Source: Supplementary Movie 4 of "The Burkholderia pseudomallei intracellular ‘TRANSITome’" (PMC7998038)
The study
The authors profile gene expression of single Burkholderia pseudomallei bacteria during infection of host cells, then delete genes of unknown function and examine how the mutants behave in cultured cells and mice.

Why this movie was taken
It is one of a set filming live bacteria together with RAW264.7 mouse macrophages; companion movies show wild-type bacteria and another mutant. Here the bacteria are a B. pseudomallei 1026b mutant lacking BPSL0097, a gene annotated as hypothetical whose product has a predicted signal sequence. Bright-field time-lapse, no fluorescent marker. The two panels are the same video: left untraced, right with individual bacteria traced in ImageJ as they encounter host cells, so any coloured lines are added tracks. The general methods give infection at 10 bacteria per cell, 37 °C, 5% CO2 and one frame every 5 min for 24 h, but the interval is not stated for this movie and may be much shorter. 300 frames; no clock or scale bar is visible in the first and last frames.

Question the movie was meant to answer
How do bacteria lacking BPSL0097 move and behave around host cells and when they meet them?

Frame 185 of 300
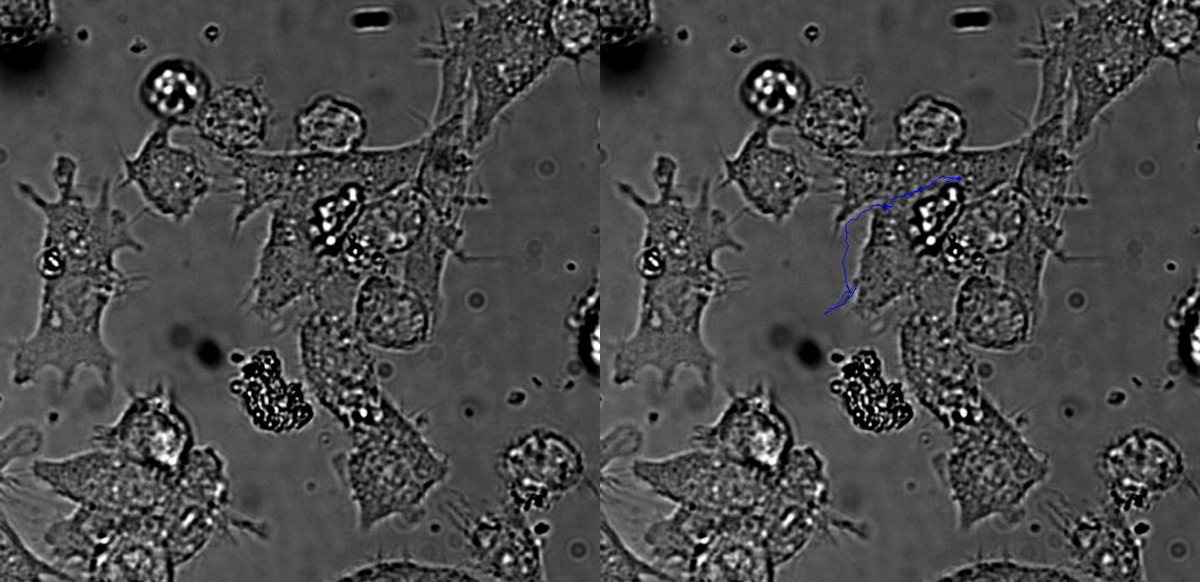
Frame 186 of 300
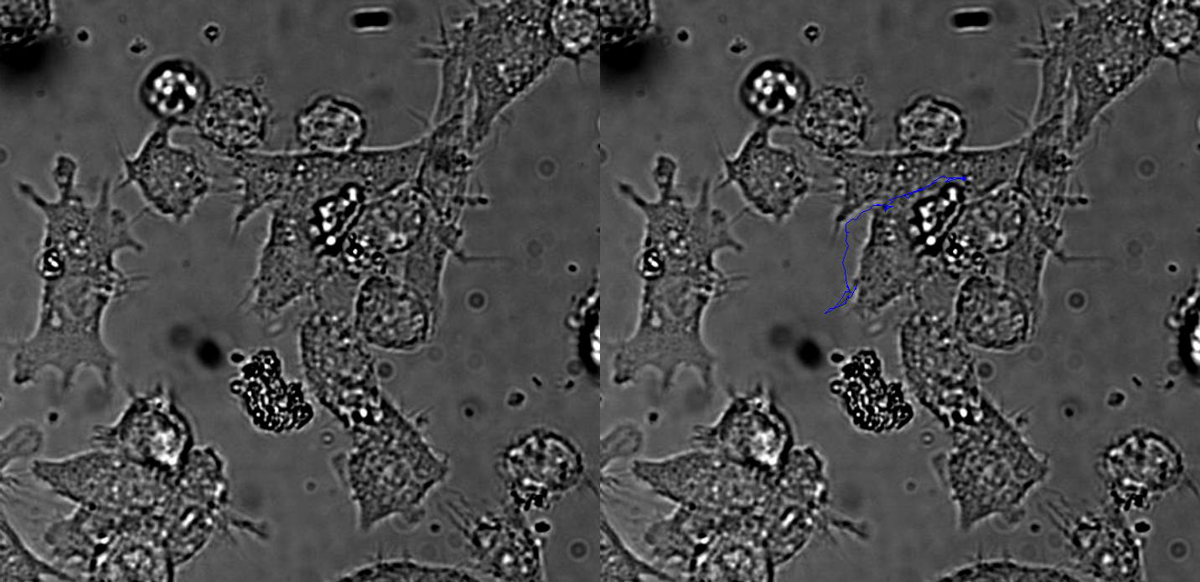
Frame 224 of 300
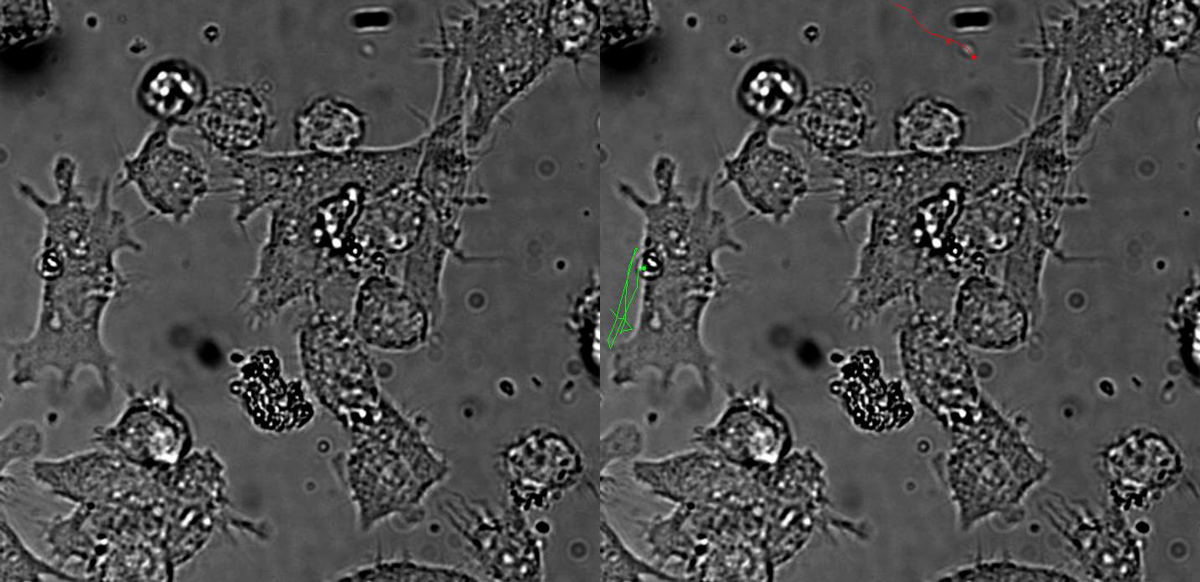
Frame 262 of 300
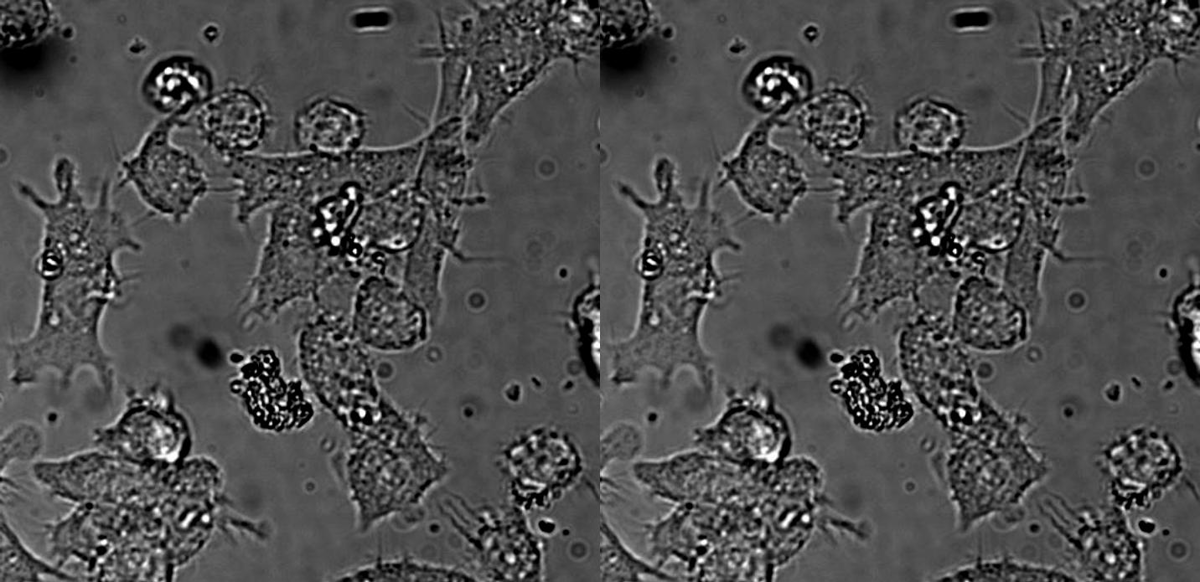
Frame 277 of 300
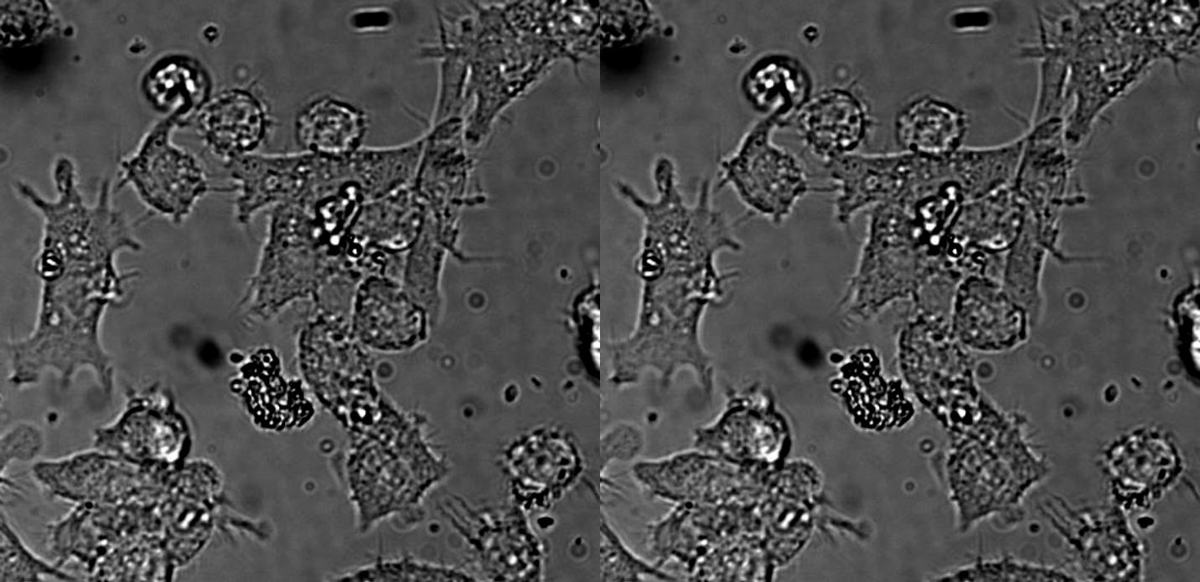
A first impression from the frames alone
One bacterium shuttles up and down the same corridor beside a macrophage. Seen: the second traced bacterium runs up, down, up, down, up and down along nearly the same line parallel to the cell margin, with one short stop at a round refractile body. Inference: run-reverse swimming with little change of angle, combined with guidance by the cell wall or dish, would keep a non-adherent bacterium searching one host cell. Attraction to the cell is another possibility. An untraced swimmer also crossed and recrossed this cell at about 121-142 and 162-176. It may be the same bacterium.

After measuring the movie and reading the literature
Bacterium swims back and forth beside a macrophage
One swimming bacterium made six back-and-forth runs beside a macrophage, and because a few bacteria in open fluid also turned straight back, ordinary reversing can explain it, although extra guidance by the cell was not ruled out.

A Burkholderia pseudomallei mutant lacking the surface protein BPSL0097 swims beside an isolated macrophage. The first reader saw it run up and down one strip and proposed reversals plus guidance by the cell.

A limit comes first. The deciding test, whether reversals are commoner near cells than in open medium, could not be settled. Automatic counts suggested no difference, but when every event was inspected only 9 of 22 were real: 1 of 7 open, 8 of 15 near or over cells. Adding two open reversals found by eye leaves 8 against 3, too few to compare. A near-cell excess remains possible.

The event itself is real. A streak or dot in the untraced panel follows the green marker through most of frames 203-243. One bacterium makes six alternating runs; 5 of 5 turns are 162-177 degrees. The path is about five times longer than wide (SD 35 against 6.7 px). It stops several times, not once. The strip tilts about 10 degrees from the margin, and only part of it, chiefly 227-232, hugs the edge.

What survives is narrower than 'the cell is irrelevant': tight reversal does not require a host cell. In Movie 5, another non-adherent mutant, two bacteria reverse in open medium; one turned 169-175 degrees, 125 px from the nearest masked cell. In Movie 4 another swimmer turns 171-179 degrees in the gap between cells, though near an out-of-focus body. This partly meets the first reader's refuting condition, for angle but not for rate. A simulated reverser without a wall gives a similar strip (median SD 8.7 px, 5-95% 4.4-15.0), on an assumed heading noise. Guidance is therefore unnecessary, but brief guidance or trapping at the margin and refractile body is plausible.

In Movie 5 one bacterium also shuttles by an elongated macrophage. Wild type in Movie 3 gave no confirmed reversal, but with confirmed mutant events the contrast is not significant (p = 0.18-0.30) and conditions differ; no gene effect is claimed.

The paper traces this bacterium and says only that mutants contact cells briefly; I found no turn angles or reversals in the text read or in Figs 2 and 5. Reversal in bulk liquid is described for a Burkholderia relative, reversing near host cells for Pseudomonas aeruginosa, and stops at raised features for Salmonella.

Verdict: observation confirmed; reversal component supported; guidance and attraction untested. The mechanism was not seen. The useful test is wild type and mutant at one stated frame rate, with and without cells.

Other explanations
1. Cell-edge guidance sets the strip. For: one run (227-232) follows the margin; more confirmed reversals near or over cells (8) than in open medium (3). Against: other runs lie up to 21 px away and are tilted about 10 degrees; the width is expected without a wall. As main cause about 15%; as a minor contribution about 45%.
2. Reversals forced by obstacles (refractile body above, foot below). For: turns at 213-214 and 224-227 lie at or close to the body. Against: the turn at 240 is mid-strip, the pause at 229-231 gave no reversal, and open-medium reversals exist. About 20% as a contribution.
3. Chemotactic attraction or retention. For: about 40 frames beside one cell. Against: nothing decisive, since the rate test failed. About 5%.
4. Tracing error or two bacteria joined. For: faint at 225-227 and 233-235. Against: continuous streaks otherwise. About 3%.
5. Effect of losing BPSL0097. Not testable: the BPSS1860 mutant does it too. My first off-cell mutant-against-wild-type contrast (11/198 against 0/100, p = 0.018) is withdrawn: with confirmed events it is 4/198 (p = 0.30) or 6/198 (p = 0.18), and imaging conditions differ.

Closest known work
Nearest: PMC12820085 (opened). The polar-flagellated Caballeronia, from Burkholderia sensu lato, reverses repeatedly in bulk liquid, described as the general pattern of polarly flagellated species. Same: repeated reversal without a host. Differs: no macrophages; the search for 'pseudomallei' in it returned no B. pseudomallei track.
PMC5155295 (opened): Pseudomonas aeruginosa near host-cell surfaces and glass; run-reverse-turn with pauses. Differs: species, flat confluent cells.
PMC3406100 (opened): Salmonella near-surface swimming with brief stops at raised features. Differs: not back-and-forth retracing.
PMC5711944 (opened): Pseudomonas putida polar bundle, reversals centred on 180 degrees. Differs: no host.
Left as new: only the setting, one B. pseudomallei mutant re-passing one macrophage.

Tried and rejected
Automatic reversal rates in Movie 5: rejected as evidence, only 9 of 22 events confirmed. Mutant-against-wild-type difference: withdrawn; both wild-type candidates were false. Seeded re-tracking of the second open-medium swimmer (frames 46-57) jumped to a stationary neighbour, so its angles are not measured. Automatic reading of the green marker failed where lines cross. Near-against-open rate in Movie 4: only 6 open swim-frames. Literature searches for B. pseudomallei swimming near macrophages, walls or algal cells gave no direct match. Chemotaxis mutants, inert obstacles and cell-free wells cannot be tested here.

